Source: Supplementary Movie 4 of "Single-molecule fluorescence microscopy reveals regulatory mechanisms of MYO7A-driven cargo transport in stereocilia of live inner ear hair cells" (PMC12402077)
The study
The authors image single myosin molecules by light-sheet microscopy (diSPIM) in stereocilia, the actin-based protrusions of inner ear hair cells, in live explants of newborn mouse vestibular epithelium. They ask how the motor MYO7A behaves in stereocilia under different conditions.

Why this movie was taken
It is the untreated condition of a conditional dimerization experiment. A vestibular hair cell (postnatal day 2) expresses HaloTag-MYO7A-HMM-FKBP, a MYO7A fragment with motor and neck, which the drug AP20187 can link into pairs through FKBP. Here no AP20187 was added. Only a small portion of the HaloTag is labelled, with 0.3 nM JFX554 ligand, so that individual molecules can appear as spots. Single panel, one channel, inverted grey scale (dark = JFX554 signal). Circles, when they appear, mark molecules picked by the authors. Single focal plane, one frame per second (100 ms exposure), 37 °C; printed clock 0 to 199 s. Scale bar 5 µm.

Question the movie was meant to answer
How do individual molecules of this MYO7A fragment behave in stereocilia over time when the dimerizing drug is absent?

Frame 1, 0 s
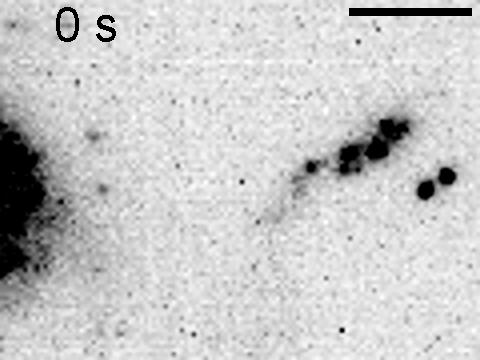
The system is the sensory hair bundle of a vestibular hair cell. Each stereocilium is a membrane-wrapped core of parallel actin filaments with their barbed ends at the tip, so a barbed-end-directed myosin such as MYO7A can in principle walk from the cell body toward the tip. Full-length MYO7A sits with the tip-link machinery and has long been thought to tension the mechanotransduction channels, although adult cochlear hair cells that lose most of their MYO7A keep a normal resting open probability (PMC11725811). The fragment here keeps the motor and neck but lacks the cargo-binding, autoinhibitory tail. Without AP20187, FKBP should leave it mostly monomeric. A lone head can bind actin and stroke, but should struggle to take successive steps without a partner to hold the track, so the movie asks whether it advances, diffuses or only binds briefly.

At the start, the labelled fragment is abundant in the saturated mass at one edge, probably the cell body. Two faint, blurred spots just beyond it could be single molecules in stereocilia. Farther out, beyond a stretch without visible spots, a chain of intense spots with a fading tail, and two separate bright spots beside it, probably mark distal stereocilia where many molecules have accumulated, though dye-bound aggregates are possible. The shafts themselves are unlabelled, so their paths are inferred. Pixel-sized specks are probably camera noise. One frame cannot show movement.

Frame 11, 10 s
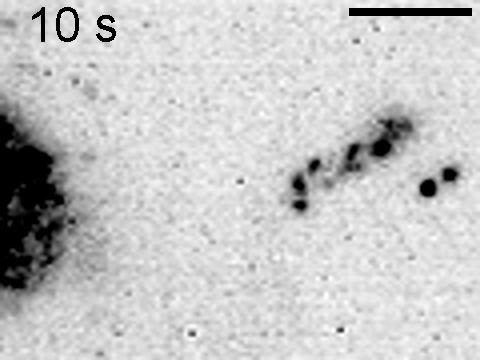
The labelled fragment shows no clear run from the cell body toward the stereocilia tips over these 10 s. The two faint spots beyond the cell body are already gone by 2 s, and later faint, blurred spots nearby cannot be linked into tracks. This fits molecules that bind actin only briefly or diffuse freely, as expected of single heads, although leaving the focal plane or bleaching would look the same.

In the cell body, the ragged signal edge is redrawn between successive frames, probably because many unresolved molecules move faster than the one-second sampling.

The distal chain changes more slowly: its outer end dims, while the faint tail facing the cell body sharpens late, between 8 and 10 s, into two distinct spots. Because one end fades as the other sharpens, a tilt or focus shift of the bundle is at least as likely as motor transport. The neighbouring bright pair persists and keeps its spacing, so it is probably a stable accumulation or aggregate rather than single moving motors.

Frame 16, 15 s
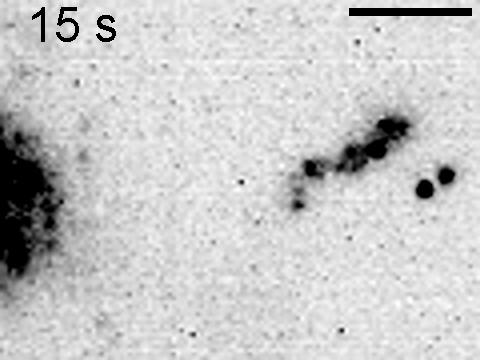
The distal accumulations mostly rearrange in place, and still no molecule of the fragment makes a traceable run out from the cell body. Within the chain, the middle of the three spots nearest the cell body fades at about 11 s, while its neighbour grows denser. By 15 s the outer end has darkened again, reversing its earlier dimming. That reversal argues against steady tipward transport. Changing focus or local exchange of bound molecules would explain it better.

The chain's brightest spot and the neighbouring pair shift together toward the cell body, by roughly 0.1–0.2 µm, while the camera-fixed specks do not follow. This suggests a slight movement of the bundle or tissue rather than motors stepping. The pair keeps its spacing, as a stable accumulation would.

Near the cell body, faint blurred spots reappear briefly, including at 14 and 15 s, but cannot be joined into tracks. They are compatible with short actin binding or diffusion by unpaired heads, though the shafts remain unseen.

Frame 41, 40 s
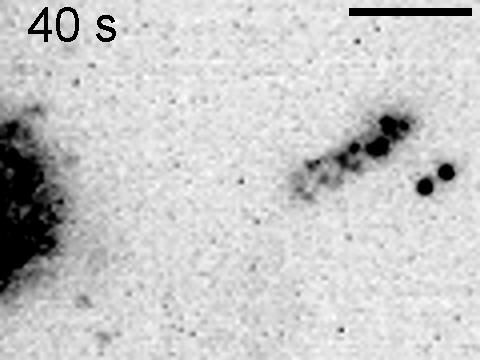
The fragment still shows no sustained advance toward the tips, and most of the change is within the distal accumulation. By 19 s, the intense spot near the end facing the cell body has faded. From 28 s, weaker spots fill a straight band about 1 µm wide, which is fading at that same end by 40 s. Local binding and release, bleaching and focus shifts could all contribute.

The farther spots hold their positions, and the neighbouring pair keeps its spacing, so those molecules are probably held in place or aggregated. The band's shape suggests an elongated compartment, perhaps one or a few stereocilia, rather than only a row of separate tips as first proposed.

Blurred spots recur in a roughly 1 µm zone beside the cell body without consistent outward displacement. This fits brief binding or diffusion by single heads, but the frames seen here are too far apart to establish that these are the same molecules. The cell-body edge keeps reshuffling.

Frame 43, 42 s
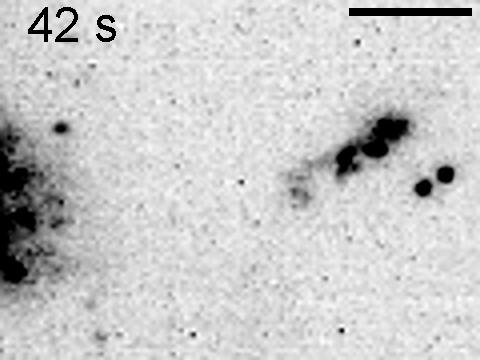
One labelled molecule, or a small cluster, now lingers just outside the cell body: a compact spot absent at 40 s appears at 41 s and is still there at 42 s. If it is the same spot, it moved only about 0.3 µm, mostly along the cell-body edge rather than outward. That fits brief actin binding or confined diffusion by an unpaired head better than a tipward run, although two sightings cannot rule out slow stepping. A fainter spot in the same basal zone also stays nearly in place for these frames, while another appears only at 41 s.

Between 41 and 42 s the distal accumulation is rearranged abruptly. Its middle and outer parts become denser as the part nearer the cell body thins, leaving a faint patch at the end. Over the same interval the dense cell-body signal breaks up and recedes. Such widespread, fast change suggests a small tissue or focus shift, perhaps with molecular exchange, more than directed transport. The neighbouring pair shifts only about 0.1 µm and keeps its spacing.

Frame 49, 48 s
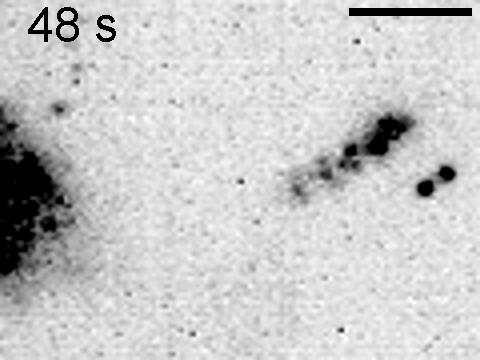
The unpaired fragment keeps reaching the zone just outside the cell body and wandering there, without heading for the tips. The lingering molecule seen at 42 s blurs and drifts about 0.6 µm back toward the cell body by 44 s, then is lost at 45 s. A similar spot, perhaps the same molecule or a newcomer, appears at 46 s and slides roughly 0.6 µm along the cell-body edge by 48 s. Elsewhere along this edge, a fainter spot stays nearly in place from 45 to 47 s, then disappears. Backward and sideways moves fit confined diffusion with brief actin binding better than barbed-end stepping, though bundle movement could contribute.

The dense cell-body signal expands again by 47–48 s, so its earlier retreat was reversible, from focus, tissue movement or fast unresolved molecules.

In the distal band, the middle thins while weak spots refill the gap toward the cell body, suggesting local exchange, bleaching or refocusing. The outer mass and neighbouring pair stay put.

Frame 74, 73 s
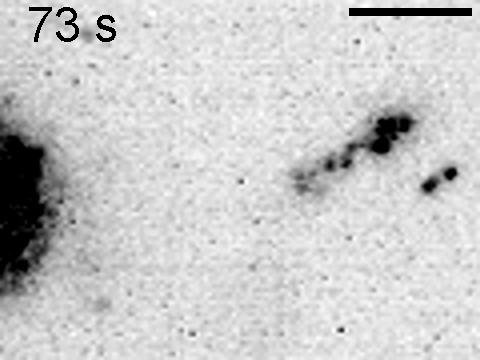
The unpaired fragment still makes no visible advance toward the stereocilia tips, and its molecules stay near the base instead. The spot that had slid along the cell-body edge by 48 s, or one replacing it, is seen again at 52 and 56 s, displaced about 0.6 µm in total along that edge and slightly back, and is gone from there by 60 s. Farther along the edge, weak spots recur within about 0.5 µm of one place at 56, 60, 65 and 73 s. That could be repeated brief actin binding by different single heads or one molecule wandering in a confined compartment; samples 4–5 s apart cannot distinguish these or exclude short runs.

The distal band keeps its length while its inner spots rearrange, suggesting exchange or refocusing rather than net delivery. By 73 s the neighbouring pair has dimmed for the first time, probably through bleaching, unbinding or defocus. The pair and the outer mass both shift 0.1–0.2 µm away from the cell body, reversing the earlier drift, which suggests bundle movement rather than stepping.

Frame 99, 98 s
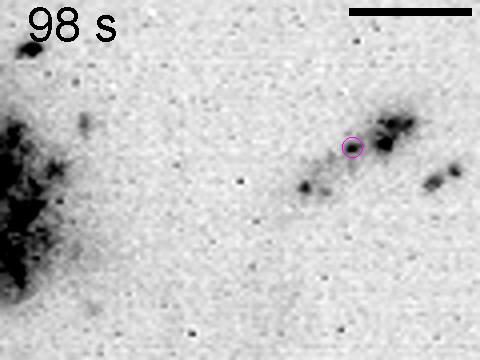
Two labelled molecules within the distal band advance toward the outer accumulation, the clearest outward movement so far, and they do it in hops rather than a steady walk. The authors' circles first appear at 87 s. The trailing one moves about 1.1 µm by 93 s in jumps of 0.2–0.35 µm separated by pauses, then stalls. The leading one moves about 1.0 µm by 91 s, nearly stops from 92 s at the basal edge of the outer accumulation, and its mark is gone by 96 s. The neighbouring pair moves less than 0.1 µm, so bundle drift does not explain this. A lone head could hop by releasing actin, diffusing a short way and rebinding; transient partners or several heads sharing actin could also contribute. Neighbouring spots are close and swap brightness, so an exchange of identities remains possible.

My earlier picture of purely local rearrangement was therefore too strict. Near the cell body, weak spots still recur without outward tracks.

The outer mass and pair dim by 98 s as the cell-body signal fragments, suggesting bleaching, focus change or both. A dense patch, faint at 97 s and intense at 98 s beside the cell body, may be material entering the plane.

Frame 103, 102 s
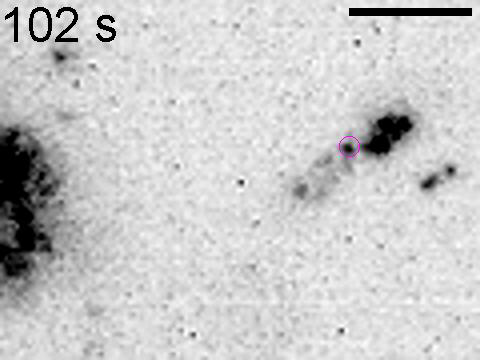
The marked molecule now appears held rather than walking. From 98 to 102 s its circle shifts about 0.13 µm toward the cell body, and the neighbouring pair shifts about 0.2 µm the same way, so bundle drift can account for most of that motion. The trailing molecule's near-stall therefore persists for several more seconds, just short of the outer accumulation. A head resting on actin, association with other bound molecules or a physical barrier could hold it there. That leaves the earlier outward step looking brief, and weakens any reading of it as sustained motor-driven transport.

The outer accumulation and the pair become dense again by 101–102 s, so their dimming at 98 s was mainly a focus effect or reversible exchange, not bleaching.

The dense patch beside the cell body moves about 1.2 µm outward by 101 s, shrinking and fading after 100 s. It is too large and bright for a single molecule, and its rapid travel suggests a drifting membrane or protein cluster passing through the plane. The weak spot below it fades at 99 s without an outward track.

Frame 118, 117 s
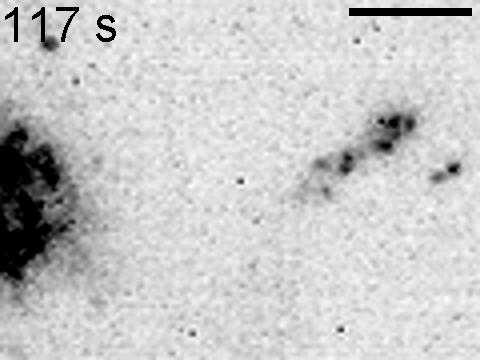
The unpaired fragment now moves both ways in the distal compartment, which argues against uniform tipward walking. The authors' mark on the stalled molecule is gone by 104 s, so that track ended, perhaps by bleaching or merging with neighbours. Between 110 and 117 s, two spots in the inner band part: one stays in the outer half while the other, if it is the same molecule, slips about 0.7 µm toward the cell body, as diffusion between brief actin attachments could do. The outer accumulation thins into separate spots as this stretch fills, so backward redistribution, focus change and bleaching all remain possible.

The neighbouring pair changes in abrupt steps. Its inner member, by now drawn out into two barely resolved sites, loses about half its signal within two seconds at about 111 s and only the outer site remains, so its centre appears to shift outward without any molecule moving. Its outer member brightens by more than half between 114 and 115 s. Such jumps fit single dyes bleaching, unbinding or arriving at fixed binding sites, so the pair probably holds a few bound molecules rather than one large aggregate.

Beside the cell body, one spot lingers within about 0.5 µm from 107 to 114 s and is faint by 117 s. The dense body that drifted there earlier persists nearly in place. Neither advances toward the tips.

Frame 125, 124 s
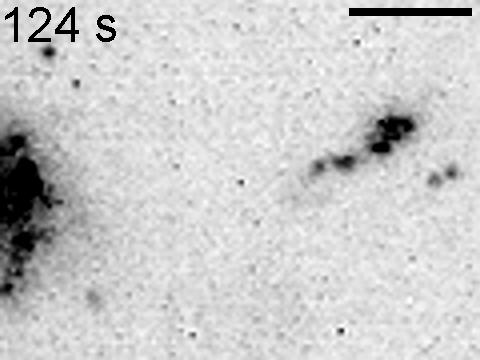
The unpaired fragment again lingers and disappears without a run toward the tips. Beside the cell body, one molecule or small cluster is seen through most of 120 to 124 s, moving only about 0.3 µm, sideways and slightly back. It occupies the same place as the spot of 107–114 s, so this may be one tethered object or a site where heads keep rebinding.

In the distal compartment, a spot on the flank of the inner band keeps its place from 117 to 123 s, then is gone within one second. That abrupt loss fits release from actin or bleaching of a single dye better than gradual transport. In the inner band, the denser spot resolves into two at 123 s and merges again at 124 s, suggesting local back-and-forth motion.

The outer accumulation is dense again by 124 s, so its earlier thinning was not simply bleaching or lasting inward loss. The neighbouring pair keeps its spacing throughout. Its outer member falls by about 40% within one second at 124 s, back to its level before the jump at 115 s, while the inner member does not change. A focus shift should have dimmed both, so one extra molecule probably stayed bound there for about 9 s and then unbound or bleached.

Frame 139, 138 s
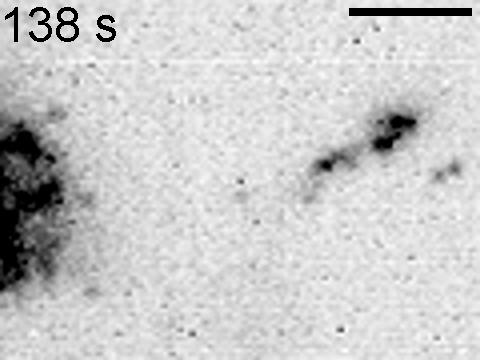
The unpaired fragment keeps lingering near the base, and I see no run toward the tips over these 14 s. Beside the cell body, a faint blurred spot recurs within about 0.4 µm of its position at 124 s in most frames up to 138 s. A spot has been present in most frames at this same place since about 20 s, jittering by a few tenths of a micrometre without spreading farther. Single heads repeatedly binding in a confined space could produce this, but one tethered cluster, vesicle or short protrusion that sways would look the same. Two others, nearer the dense signal, barely move between 136 and 138 s. A faint spot midway to the distal compartment at 138 s is a single sighting, with no direction.

In the distal compartment, the inner band's two sites, roughly 0.6 µm apart, trade density: the outer is stronger at 136 s, the inner at 138 s. Exchange, back-and-forth diffusion or refocusing could explain this better than steady outward walking. A weak spot also sharpens at the band's basal end. The outer mass and the neighbouring pair end about 0.1 µm away together, so bundle drift, rather than stepping, probably moved them.

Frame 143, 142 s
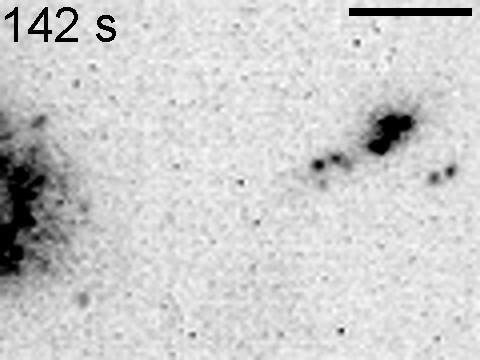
The unpaired fragment stays mobile at the base without moving tipward. Two molecules or small clusters beside the cell body can now be linked second by second. One, at the basal edge, jitters about 0.3–0.5 µm between frames, while the other drifts about 0.8 µm. Both end nearer the cell body, as diffusion with brief actin binding could produce. Bundle drift contributes, since the distal pair also shifts about 0.2 µm inward. A third spot lies about 0.7 µm farther out at 140 s than at 139 s and is gone at 141 s. That jump is probably too fast for MYO7A stepping, so free diffusion or a different molecule is likelier. The midway spot at 138 s is gone a second later.

In the distal band, a weak basal spot reappears about 0.8 µm farther out, mostly within the first second. A quick hop or replacement fits better than a steady walk. By 142 s the outer accumulation is denser and the pair sharper while the cell-body signal retreats, suggesting refocusing more than net delivery.

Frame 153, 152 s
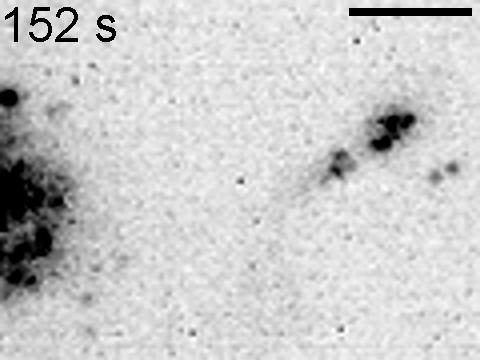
Near the cell body, one unpaired molecule or small cluster hops back and forth rather than making an outward run. It ends about 1.3 µm from its 142 s position at 149 s, but by two or three sudden shifts of 0.4–0.7 µm separated by pauses and by a backward move of about 0.35 µm at 148 s, and by 150 s it is about 0.8 µm back. Its net path also starts from an inward excursion, since the spot already lay beyond its 142 s position at 138–139 s. The distal pair moves only about 0.1 µm, so bundle drift cannot explain it. Confined diffusion with brief binding, or jitter of a tethered cluster, fits this better than stepping. At the basal edge, a second spot about 1.5 µm farther out appears only at 150 s.

In the distal band, the inner basal spot holds until 149 s and is nearly gone by 151 s, leaving spots roughly 0.5–0.9 µm farther out, consistent with a hop or exchange. A dense body about 0.8 µm wide enters beside the cell body from 149 s, probably an aggregate or vesicle.

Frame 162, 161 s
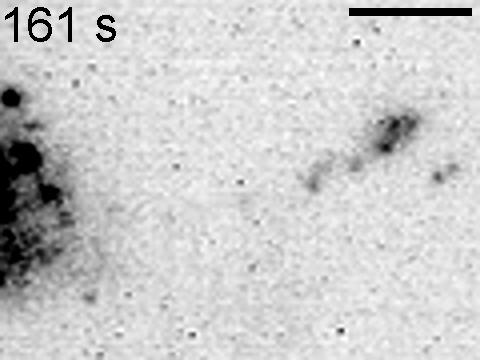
Within the distal compartment, the unpaired fragment may be making a stepwise outward advance. A spot in the inner band stays nearly still from 152 to 156 s, then, if it is one molecule, lies about 0.3–0.4 µm nearer the outer accumulation at 158–160 s and about 0.7 µm nearer at 161 s, dimming at that last position. A brighter spot flashes at the outermost position at 157 s, so exchange between neighbouring molecules is also possible. A weaker spot at the band's basal end shifts outward about 0.4 µm between 158 and 160 s. The neighbouring pair moves only about 0.1 µm, so drift explains little. Pauses broken by hops suggest release and rebinding, or chance cooperation between nearby heads, more than continuous walking.

Near the base, motion is not sustained outward. One blurred spot, if the same throughout, moves out about 0.9 µm by 158 s, then back past its start. Two others appear only at 158 s, while weak spots recur at the basal edge. Such motion fits diffusion with brief binding.

The dense body beside the cell body stays put, so it is probably tethered. The outer accumulation dims by 161 s, as it has reversibly before.

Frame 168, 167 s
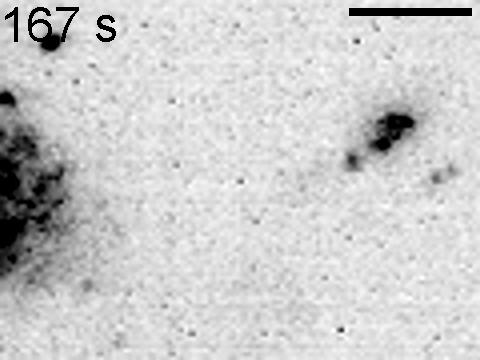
The unpaired fragment is now held in the distal compartment rather than advancing. The spot that seemed to run outward and fade by 161 s becomes dense again from 162 s and stays within about 0.2 µm until 167 s, just short of the outer accumulation, so its fading was not a loss. The circled molecule also stalled just short of that accumulation, so crowded bound molecules or a local barrier may hold heads there. The basal spots of the inner band thin to a smear by 166 s and are nearly gone at 167 s, without any traceable outward move; release, bleaching or defocus fits better than delivery. The outer accumulation darkens while the neighbouring pair dims, so one uniform focus change cannot explain both.

Near the cell body, the basal-edge spot jitters by up to about 0.5 µm. Another, if one molecule, slides about 0.8 µm sideways, then drifts back, consistent with diffusion and brief binding. A second dense body about 0.8 µm wide enters at 166 s, probably an aggregate or vesicle.

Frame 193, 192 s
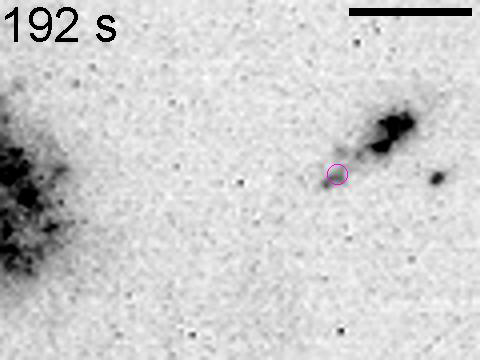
An unpaired molecule, or a small cluster, now makes another stepwise outward advance within the distal compartment. A faint spot waits at nearly the same place from 184 to 187 s; the authors' circle then moves about 0.8 µm toward the outer accumulation between 188 and 191 s, in hops of 0.2–0.35 µm per second, and is already still from 191 to 192 s. The neighbouring spot moves only about 0.1 µm, so bundle drift explains little. Release and rebinding, or transient cooperation between heads, could drive it, but a spot remains just behind the circle at 192 s, so exchange or diffusion is possible.

The isolated spot basal to the outer accumulation holds until 179 s, then slips back about 0.4 µm within one second. Spots from 187 to 192 s lie progressively farther out again, so this molecule, if the same, moves both ways.

The neighbouring pair becomes one spot because its outer member is lost between 170 and 172 s, probably by bleaching or unbinding. The inner member then roughly doubles in signal at 178 s without moving, as if a second labelled molecule bound there; the two did not merge.

Near the cell body, the basal-edge spot lingers, slides about 0.7 µm sideways and is gone by 184 s. Both dense bodies also disappear, weakening my tethered reading.

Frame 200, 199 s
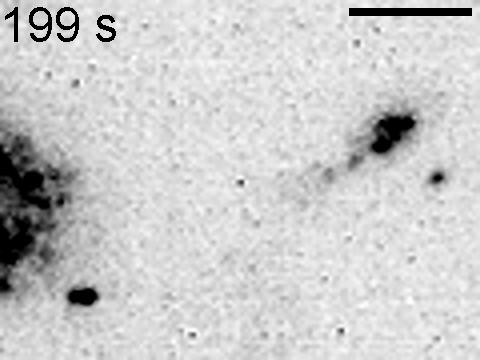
The outward advance seen by 192 s does not continue: the authors' marked molecule stays held in the distal compartment from 192 to 195 s, and its mark is gone by 196 s, so the track ends before the outer accumulation. The steady neighbouring spot rules out bundle drift as the cause of the stall. A much denser spot appears just basal to it at 193 s, shifts about 0.35 µm outward by 194 s and is gone by 195 s, probably a cluster or vesicle crossing the plane. The faint spots refilling the inner band from 196 s move back and forth without a clear run, as diffusion or exchange with brief actin binding could produce.

Beside the cell body, another dense body appears at 193 s, shifts about 0.7 µm while rotating, then settles; it is too bright for one molecule.

Over the whole movie, the unpaired fragment mostly lingers, hops or reverses. Rare short, stepwise advances occur, but no continuous run from cell body to tip is traceable. That absence is weak evidence on its own, because almost no spots ever appear in the stretch between the cell body and the distal compartment, so the connecting shafts probably lie outside this plane.

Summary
Stereocilia are actin-cored protrusions whose filament barbed ends face the tip, so a barbed-end-directed myosin that steps repeatedly could walk outward. This MYO7A fragment keeps motor and neck but, without AP20187, should be mostly single heads, which can bind actin but should struggle to take successive steps. Beside the presumed cell body, blurred spots jittered, slid sideways and drifted back within about 1 µm; one site was occupied in most frames from about 20 to 180 s. An apparent outward move of about 1.3 µm (142–149 s) included a backward shift and reversed by 150 s.

In the distal compartment, probably one or more stereocilia, spots paused, hopped or slipped back (110–117, 179–180 s). Outward hops at 87–93, 156–162 and 188–191 s ended in stalls or loss. The neighbouring pair changed in abrupt steps at fixed places, losing signal at about 111, 124 and 171 s and gaining it at 115 and 178 s, as expected of a few bound molecules bleaching, leaving or arriving. The outer accumulation dimmed and recovered reversibly and remained dense at 199 s, while the inner band weakened. Bleaching, focus change and molecular exchange probably all contributed.

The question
Without the dimerizer, the fragment mostly binds in place, lingers or moves back and forth, with rare short stepwise advances and no sustained run. The circled molecules advance about 0.8–1.1 µm within 3–6 s (87–93, 188–191 s), in hops of 0.2–0.35 µm, then stall for several seconds and are lost (93–103, 191–196 s). This fits the authors' description of stepwise rather than processive movement. In the companion movie with AP20187, marked molecules instead travel about 1.6–2.3 µm over 36–64 s, roughly 0.03–0.06 µm/s. The hops here are several times faster than that walk, so release, short diffusion and rebinding may suit them better than continuous stepping. Band spots also last far longer than those in the non-fused HaloTag control, where most disappear after one frame, so much of the fragment is bound rather than freely diffusing. Limits remain: one focal plane, unlabelled actin, possible identity swaps, and a stretch between cell body and distal compartment where almost no molecules appear, so absence of a full-length run says little. One cell per condition cannot give rates.

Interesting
First, the outer accumulation persists without the tail or dimerizer. Single heads may bind there with exchange, or aggregates may be trapped. I am confident it persists, but not of the cause. FRAP, an actin or tip marker, and a motor mutant that cannot bind actin would help.

Second, monomeric heads sometimes hop outward by tenths of a micrometre within a second, then pause, often just short of that accumulation (93–102, 162–179 s). Purified fly myosin-7a paired by its binding protein moves at only about 0.008 µm/s (PMC7835385), so these hops are hard to explain as ordinary stepping. Biased rebinding, crowding or chance pairing are possible. My confidence is low to moderate, because tracks are few and backward hops also occur. Two-colour sparse labelling, faster imaging and lower expression would test whether advances need partners.

Third, dense bodies appear and vanish beside the cell body (97–124, 149–184, 166–172 and 193–199 s). They are too bright for single molecules and may be vesicles, aggregates or debris carrying the fragment. I am sure they are not single molecules, but unsure what they are. Membrane and lysosome markers, plus ligand-only controls in non-expressing cells, could distinguish these.

